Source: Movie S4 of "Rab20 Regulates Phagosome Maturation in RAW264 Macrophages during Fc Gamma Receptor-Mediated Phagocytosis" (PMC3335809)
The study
The authors feed IgG-coated sheep red blood cells (IgG-Es) to live RAW264 mouse macrophages, which take them up by Fc gamma receptor-mediated phagocytosis. They film fluorescently tagged Rab20 alongside markers of endocytic compartments, and test what Rab20 does in this process.

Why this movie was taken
It is one of a set pairing Rab20 with a second marker in the same cell. RAW264 cells were co-transfected with GFP-Rab20 (shown green) and CFP-Lamp1 (shown red), a late endosome and lysosome marker; overlap looks yellow to orange. No mutant or drug is used. Left panel: phase contrast. Right panel: merged fluorescence of the same field. Widefield epifluorescence on a temperature-controlled stage, with images acquired every 10 s. There is no printed clock or scale bar; about 89 distinct frames would make roughly 15 min, if each is one time point.

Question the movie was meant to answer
Where are Rab20 and Lamp1 in the cell while red blood cells are taken up, and does either signal change around an ingested particle, and when?

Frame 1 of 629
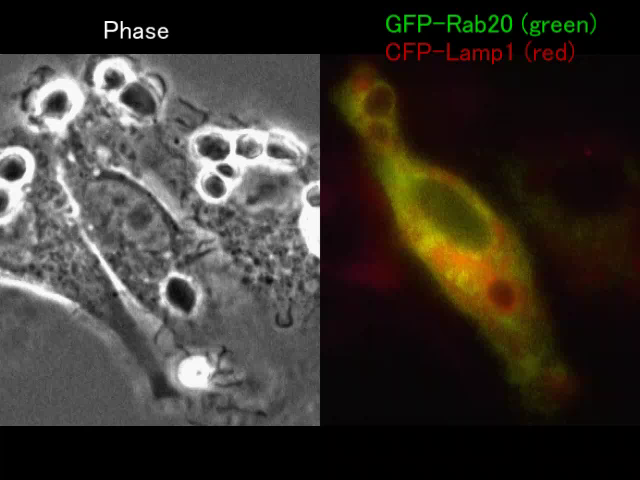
These RAW264 macrophages are meeting IgG-coated red cells. Fc gamma receptors normally bind the IgG and signal for actin-driven membrane to close around the particle; the resulting phagosome then matures by exchanging membrane with endosomes and lysosomes. Rab GTPases organise such exchange, switching between a GTP-bound membrane form and a GDP-bound form that can be held in the cytosol. Lamp1, a transmembrane protein, reports late endosomal and lysosomal membrane, so the test is whether Rab20 and Lamp1 reach the same phagosome, and in what order.

One elongated macrophage expresses both markers strongly. GFP-Rab20 is spread through its cytoplasm, with weaker signal over the nucleus, suggesting a large soluble pool, though widefield blur contributes. Lamp1-rich membrane is concentrated beside the nucleus, partly overlapping Rab20, as expected for clustered late endosomes and lysosomes.

Uptake has apparently already begun. A dark, angular red cell past the nucleus matches a GFP-poor disc with relatively strong Lamp1 signal, and another at the opposite narrow end sits within a ring carrying both markers. A single frame cannot separate a sealed phagosome from an open cup, or true enrichment from membrane squeezed around a particle. The highly refractile red cell near the tail has no clear ring and is probably only bound.

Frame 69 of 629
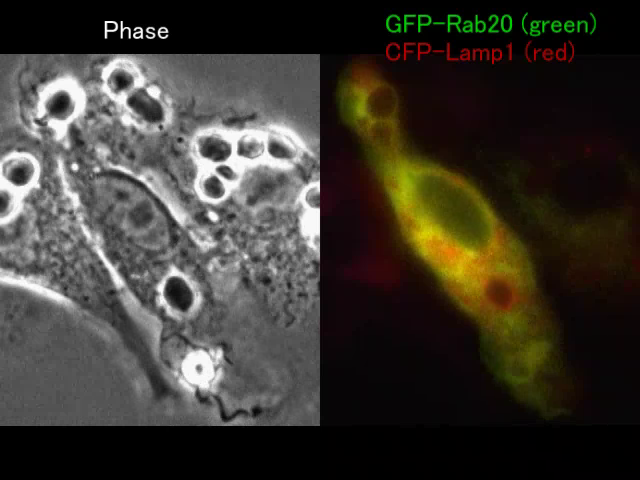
The macrophage now appears to be engulfing the refractile red cell at its tail, which earlier looked only bound. Over roughly 70 s, its GFP-Rab20-filled margin broadens around the particle, and a faint, mostly Lamp1-poor ring appears at the red cell's position. Dark, folded ruffles extend beside and beyond the particle in phase contrast. This fits an actin-driven phagocytic cup, probably triggered by Fc gamma receptors, although actin is not labelled. The red cell changes from nearly uniformly bright to a bright ring with a darker centre, so it has probably shifted in height or been deformed.

The weak Rab20 ring could be early recruitment, but cytosolic GFP-Rab20 in thicker cup walls or folded membrane would look similar. Closure is not shown.

The particle past the nucleus keeps its relatively strong Lamp1 signal without gaining a distinct Rab20 rim, and the narrow-end rings persist. Lamp1-rich membrane remains clustered beside the nucleus, with no clear delivery to the new site.

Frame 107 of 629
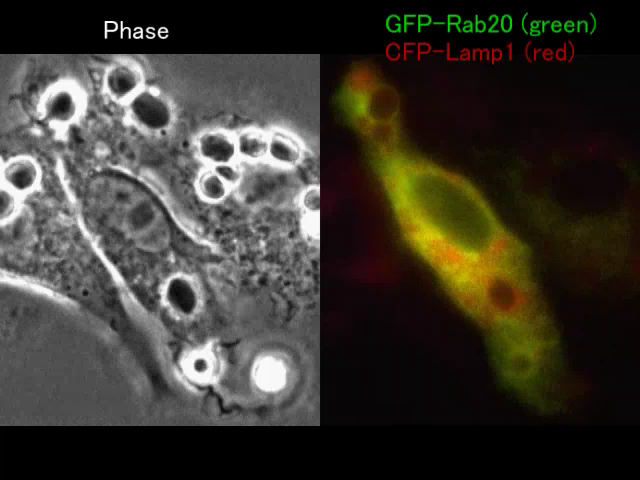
The macrophage appears to be drawing the tail red cell further into its cytoplasm, with the cup probably nearing or just past closure. Over roughly 40 s, the folded ruffles between the cell body and the particle subside, and the particle's dark centre enlarges within its bright rim, as if it is sinking or being compressed. The red cell's position in the Rab20-filled tail becomes a clearer dark disc with a thin rim. This fits cytoplasm and membrane surrounding it, but sealing cannot be seen.

The rim is a little brighter in GFP-Rab20 than the cytoplasm just outside it, which would fit early recruitment. Its Lamp1 share is no higher than in that cytoplasm, so there is no sign of Lamp1 delivery. Folded cup membrane or thicker cytoplasm around the particle could still make the same Rab20 rim.

The particle past the nucleus remains bordered by Lamp1 without a distinct Rab20 rim, consistent with an older, Lamp1-positive phagosome. Another red cell drops in from the medium beside the tail, still out of focus and with no fluorescent response around it.

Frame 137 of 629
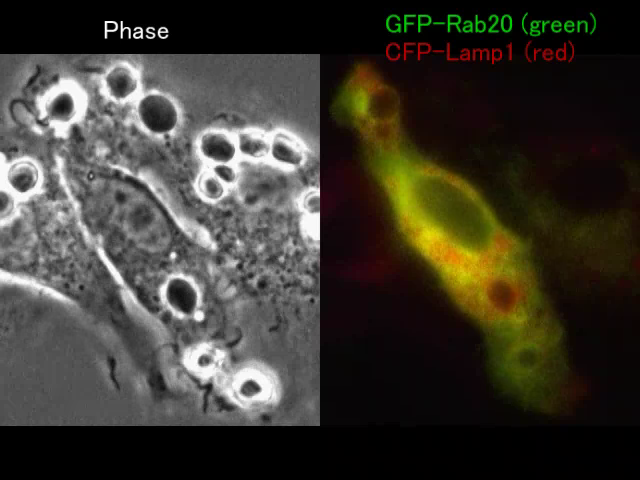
The macrophage is moving a fluid-filled vesicle, probably a macropinosome, inward from the uptake site. A small phase-bright sphere appears between the tail red cell and the older phagosome, within 10 s reaches the older phagosome's edge, and stays there. A small GFP-Rab20 ring sits on the sphere and travels with it. Being sharper than the surrounding cytosol and moving with its vesicle, this ring is better evidence of Rab20 on membrane than the cup signal was. Contact could precede fusion, as when macropinosomes dock on and fuse with phagosomes in Dictyostelium [PMC13143211], but the sphere remains intact.

The tail red cell is now a larger, clearer dark disc with a thin Rab20 rim and no more Lamp1 than the nearby cytoplasm. This fits a nascent phagosome not yet fused with late endosomes or lysosomes, although excluded cytosol still cannot be ruled out. Its phase rim has turned lumpy, so membrane is probably still remodelling there.

The second red cell has moved up against the tail particle, perhaps drawn by ruffles, but no fluorescent cup surrounds it. In a barely labelled neighbouring macrophage, a red cell beside the narrow end changes within 10 s from an oblong to a broad, smooth oval. It has probably swollen or begun to lyse inside a phagosome.

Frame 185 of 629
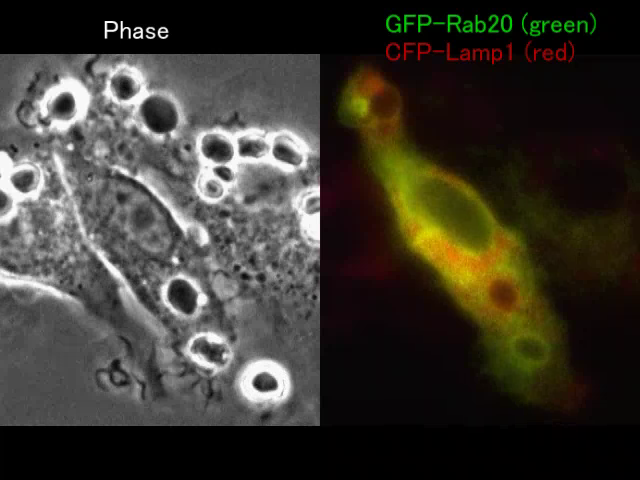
The tail red cell now appears to lie in a phagosome with Rab20 on its membrane, while Lamp1 has yet to arrive. Over roughly 50 s, its faint, thin rim becomes a larger, continuous oval ring of GFP-Rab20, about 10 to 15% brighter than the adjacent cytoplasm. Cytosol excluded from the particle would leave a dark disc without such a rim, so this strengthens the case for recruitment, although tightly apposed or folded membrane could still contribute. The bright, lumpy red cell darkens and broadens into an oval over the same period, consistent with it settling deeper into the cell as the cup finishes closing.

The ring's Lamp1 share stays slightly below that of the surrounding cytoplasm, and the older, Lamp1-bordered phagosome gains no distinct Rab20 rim. That contrast suggests Rab20 precedes Lamp1, but this phagosome has not yet shown the transition.

The bright vesicle slides along the older phagosome's edge without merging, so docking is possible but fusion is not shown. The second red cell moves away from the tail particle, so its earlier contact was not firm capture. The tail phagosome has already begun to approach the older one.

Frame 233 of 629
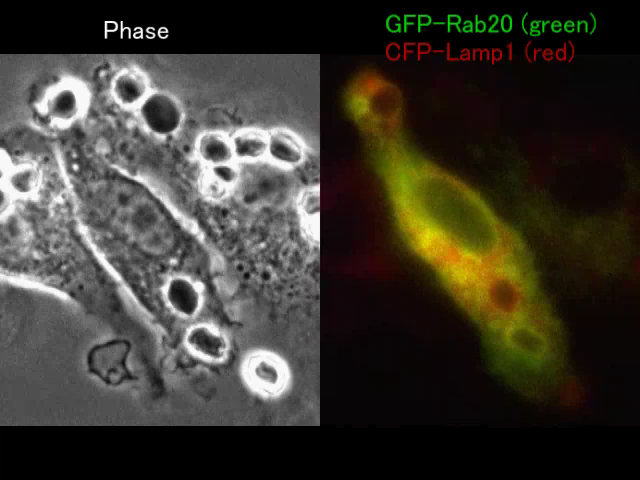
The macrophage is carrying the tail phagosome inward while Rab20 remains on its rim, which fits a sealed compartment in transit. Over roughly 50 s the ring moves a short way toward the older phagosome, which stays nearly in place. Its red cell is lumpy at first, then becomes a more compact, darker oval. Transport along microtubules toward the nucleus is likely, but nothing here labels them.

The rim also shifts very slightly from mostly Rab20 toward a Rab20-Lamp1 mixture, reaching about the Lamp1 share of the cytoplasm around it. That could be the first late endosomal fusion, but the phagosome is also entering Lamp1-rich cytoplasm, where widefield blur would add the same tint. The older phagosome still has Lamp1 and no distinct Rab20 rim.

The bright vesicle blends briefly into the older phagosome's halo, then stands out again as a bump farther round its edge, so it is still a separate vesicle. The second red cell stays beyond the tail without a fluorescent cup.

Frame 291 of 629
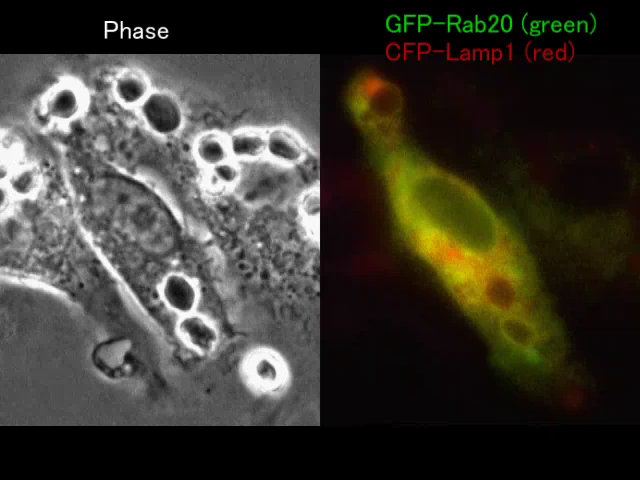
The macrophage continues to bring the tail phagosome inward, and its membrane now looks more mixed, as expected if late endosomal membrane is starting to join a Rab20-positive compartment. Over roughly 60 s the gap to the older phagosome narrows until their phase halos touch. Both particles keep separate outlines, so this is proximity rather than phagosome fusion.

The tail phagosome's rim still carries Rab20 at about the same brightness but gains some Lamp1, and its Lamp1 share now slightly exceeds that of the cytoplasm around it. Gradual small fusions, or brief exchanges of membrane, could produce this, but out-of-focus light from the Lamp1-rich area it is entering remains a serious alternative.

Behind the phagosome, a Lamp1-poor Rab20 patch brightens in the tail where folded membrane persists. It may be newly formed macropinosomes or just thicker cytoplasm. The older phagosome retains Lamp1 without a distinct Rab20 rim, and the bright vesicle persists as a bump at its edge without fusing.

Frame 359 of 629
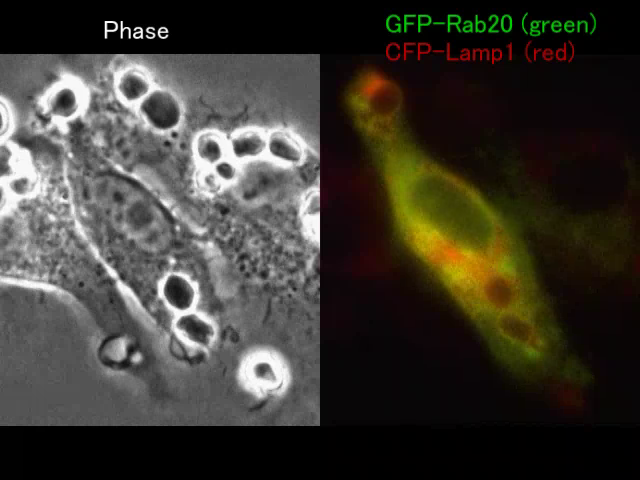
The macrophage's newer tail phagosome is shifting further from a Rab20-dominated towards a Lamp1-richer membrane, as expected if it is fusing with late endosomes or lysosomes. Over roughly 70 s, its distinct Rab20 rim dims and the Lamp1 share over the particle rises by about 40%, gradually rather than in one step. Rab20 could be leaving after GTP hydrolysis and extraction from the membrane. The Lamp1 share of the surrounding cytoplasm rises only about 13%, and that of the whole cell about 7%. Faster GFP bleaching or a focus change could therefore explain only part of the shift.

At the narrow-end particle, Rab20 beside it fades while a Lamp1 cap on one face stays bright, so that site is also becoming Lamp1-dominated.

The tail phagosome has nearly stopped moving, resting against the older one with both outlines intact, so the earlier inward transport has stalled without the two merging.

Behind it, the broad Rab20 patch condenses into compact spots and faint curved structures that remain about as bright and carry more Lamp1 than before, while phase contrast shows a thin membrane fold opening nearby. Ruffling or macropinosomes would fit. The second red cell still has no cup.

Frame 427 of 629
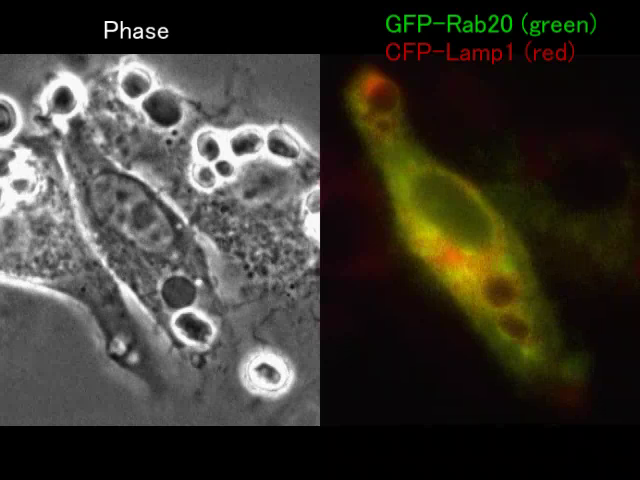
The red cell inside the older, Lamp1-bordered phagosome has probably lysed, a sign that this compartment is working as a degradative phagolysosome. The particle stays angular, dark and bright-haloed for about half the interval, then within roughly 10 to 20 s turns into a smooth, round, greyer disc with almost no halo, and stays that way. Its dark profile grows by about half, part of which may be the loss of the halo. Lysosomal enzymes may have breached the red cell membrane, letting haemoglobin spread through the phagosome and evening out its refractive index. Swelling of a shrunken but intact red cell could look similar. Focus alone is unlikely, because the neighbouring tail particle keeps its strong halo. The red cell in the neighbouring macrophage rounded just as suddenly earlier but kept its halo, so this change may have gone further.

The phagosome's fluorescence-poor disc also rounds, without a distinct Rab20 ring. Lamp1 signal over it falls by about a fifth rather than bursting, as expected if the swelling compartment displaces labelled cytoplasm. A small bright vesicle remains at its edge, again arguing against complete fusion.

The tail phagosome still holds a compact, lumpy red cell. Its Lamp1 share dips and recovers without clearly rising further, while a Rab20-rich spot just behind it becomes brighter.

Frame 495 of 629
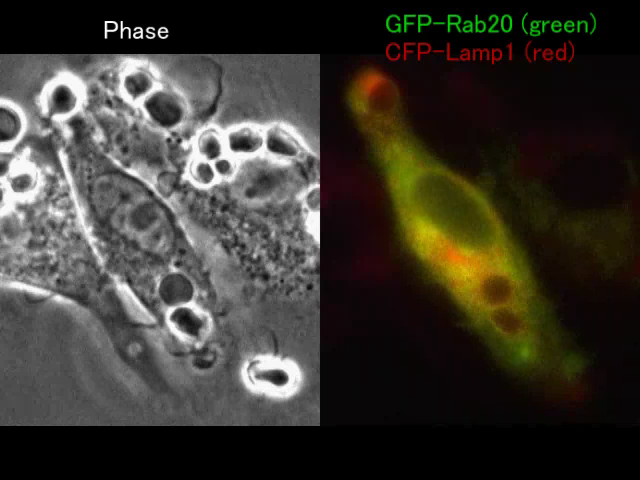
The older phagosome stays in its altered state, its red cell a smooth, round, grey disc for the whole interval of about 70 s. That persistence supports lysis or lasting swelling over a momentary focus change, and Lamp1 stays around it with no distinct Rab20 ring. The bright vesicle at its edge drops out of view for single images, probably by moving in height, but returns each time beside the phagosome and is only faint at the end. It has therefore not clearly fused.

The macrophage holds the tail phagosome against the older one and closes the remaining distance slightly. Its red cell keeps a strong halo and becomes somewhat more compact, so it has not undergone the same optical change. Its rim now carries little distinct Rab20, and its Lamp1 share rises again while that of the nearby cytoplasm does not. This fits further late endosomal or lysosomal membrane arriving as Rab20 leaves, and is hard to explain by bleaching, which would shift the cytoplasm too.

Behind it, a Rab20-rich spot coincides with a growing, dark, rounded membrane structure, probably a ruffle or macropinosome. The second red cell elongates, perhaps by tipping, but remains uncaptured.

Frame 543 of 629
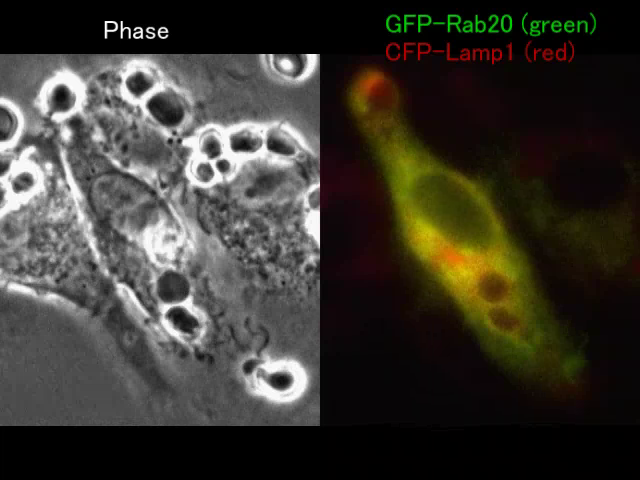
The macrophage's tail is remodelling its surface while both phagosomes hold their state. Over roughly 50 s, the Rab20-rich spot behind the tail phagosome fades, and the dark rounded membrane beside it breaks down into small, thin folds. Nothing resembling an intact vesicle travels inward from there, so a collapsing ruffle or short-lived macropinosome fits better than a stable compartment.

The tail phagosome stays against the older one, its red cell still lumpy and strongly haloed. Its membrane keeps a Lamp1 share above that of the nearby cytoplasm without regaining distinct Rab20, and the older red cell remains a smooth grey disc, so neither compartment shows a new maturation step. A bright vesicle, probably the one followed earlier, reappears where the two phagosomes meet, still separate from both, and is then lost to view.

The second red cell rounds up and shows a dark lobe on the side facing the tail, whose faint Rab20-containing margin reaches about that far. The macrophage may be tugging on it, but tipping is possible and there is no cup. The bright mass that appears beside the tail, then over the nucleus, is probably a red cell drifting overhead, since neither marker responds.

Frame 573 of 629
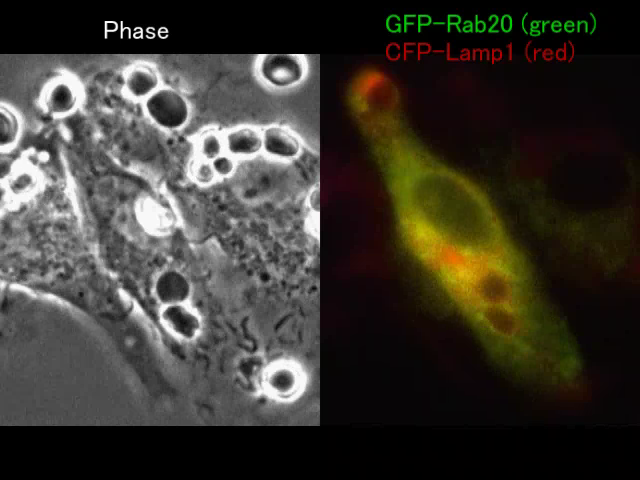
The macrophage's two phagosomes hold their positions over roughly 30 s, while activity continues at its surface. The tail phagosome's fluorescence-poor disc becomes slightly rounder and clearer, with a Lamp1-tinted rim and no return of a distinct Rab20 ring. Its red cell stays lumpy and haloed, so it still lacks the older particle's smooth, grey appearance. Some of the rounding may come from a focus change late in the interval, when several phase outlines alter together.

The bright mass over the nucleus condenses into an oval, shifts a short way and then stays. It now looks like a red cell resting on, or bound to, the macrophage's upper surface. Neither marker forms a ring there, so uptake is not shown.

The dark lobe beside the second red cell pales and breaks into folds as the red cell becomes round. It was therefore probably a macrophage ruffle rather than part of a tipping or tugged red cell. More thin folds appear around the tail, fitting continued ruffling without capture.

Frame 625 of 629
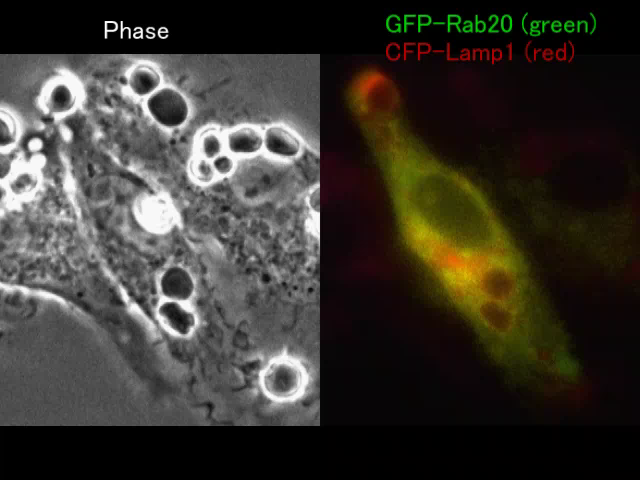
The macrophage keeps its two neighbouring phagosomes as separate compartments over about 50 s, while slightly rearranging them. They pivot around their contact, the older one shifting a little toward the nucleus and the newer one inward, perhaps through motor pulling or cytoplasmic flow. The newer phagosome's fluorescence-poor disc is rounder, but its red cell remains lumpy and haloed beside the older particle's smooth grey disc, so lysis-like change has not reached it. Its rim is Lamp1-tinted with no renewed Rab20 ring, and its Lamp1 share over the particle now nearly matches that of the older phagosome.

The Rab20-filled tail narrows somewhat and nearby folds thin out, fitting a partial retreat of ruffling membrane. A small Lamp1-tinted spot sharpens near the tip, possibly a lysosome, without a particle there. The second red cell and the one over the nucleus remain without cups.

Across the movie, the newer phagosome supports early, transient Rab20 followed by gradual Lamp1 gain. The Lamp1 share over its particle roughly doubles from its low point just after uptake, while that of the cytoplasm around it rises by about a fifth or less and the whole cell stays nearly level. Bleaching alone therefore cannot explain the change, although widefield blur leaves the exact handover uncertain.

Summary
Fc gamma receptors normally bind IgG on a red cell and drive actin to close membrane around it; the phagosome then matures by fusing with endosomes and lysosomes, with Rab GTPases organising the exchange. The movie holds 65 distinct time points, so at 10 s each it lasts about 10.7 min.

The macrophage starts with an older, Lamp1-bordered phagosome beside the nucleus and a red cell probably only bound at its tail. It surrounds the tail particle with ruffles and a cup by about 1.2–1.8 min. A Rab20-rich, Lamp1-poor rim becomes distinct by 2.3–3.2 min. The phagosome then moves inward, touches the older one's halo at about 4.2 min and comes almost to rest against it at about 6 min, without visible merging. From 4 to 6 min it shifts most clearly from Rab20 toward Lamp1, and by about 8.5 min little distinct Rab20 remains. At about 6.8 min the older phagosome's red cell abruptly becomes round and smooth, probably through lysis or swelling. The newer one stays lumpy to the end, while tail ruffling continues without further clear uptake.

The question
Largely answered for one phagosome. Rab20 fills the cytoplasm and forms a rim on the tail phagosome, faint around the cup and continuous by frame 185. Lamp1 is concentrated beside the nucleus and around the older phagosome from frame 1. The newer rim starts with a Lamp1 share just below that of the cytoplasm around it, becomes mixed by frames 233–291, and loses distinct Rab20 between frames 359 and 495. By the end the Lamp1 share over the particle has roughly doubled and nearly equals that of the older phagosome, while the nearby cytoplasm rises by about a fifth or less and the whole cell stays nearly level. The older phagosome never shows a distinct Rab20 rim. This supports early, transient Rab20 with overlapping, later Lamp1. Bleaching alone cannot explain the shift, but closure is unseen, and widefield blur and movement into Lamp1-rich cytoplasm prevent exact timing. In a companion movie with GFP-Rab20 alone, new rims also fade as phagosomes move inward. On bead phagosomes EGFP-Rab20 stayed about 20 min, and its overexpression delayed acquisition of an acidic-organelle dye [PMC4004979], so the timing here may not be that of an untransfected cell.

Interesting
1. The older phagosome's red cell changes shape and contrast within 10–20 s, starting between frames 389 and 399. A red cell in a barely labelled neighbour swells suddenly at frames 107–117 but keeps its halo, and a companion movie shows a similar loss of halo in a long-held red cell. This suggests a general step, perhaps membrane rupture after slower enzymatic damage, or osmotic swelling. I am confident of the change, less so of lysis. Load red cells with a soluble dye, add a pH reporter, and block acidification with bafilomycin.

2. A small Rab20 ring travels with a phase-bright vesicle at frames 117–127, which then stays beside the older phagosome for minutes without clear fusion. The companion Rab20 movie also shows rings on phase-bright vesicles. Rab20 probably acts on macropinosomes too. Confidence is fairly high for the vesicle and low for the later Rab20 patches in the ruffling tail. Test with fluorescent dextran, confocal imaging and a cytosolic control protein.

3. A Lamp1 patch beside the narrow-end particle brightens into a one-sided cap by frame 289 and persists, while a Rab20-rich patch next to it fades by about half between frames 193 and 625. This could be a second Rab20-to-Lamp1 succession, or lysosomes docking at one face without spreading around it. Confidence is moderate for the change and low for either cause, since cell folding and general GFP dimming at that end contribute. Test with confocal stacks, outside-only IgG staining to check sealing, and photobleaching of the cap.

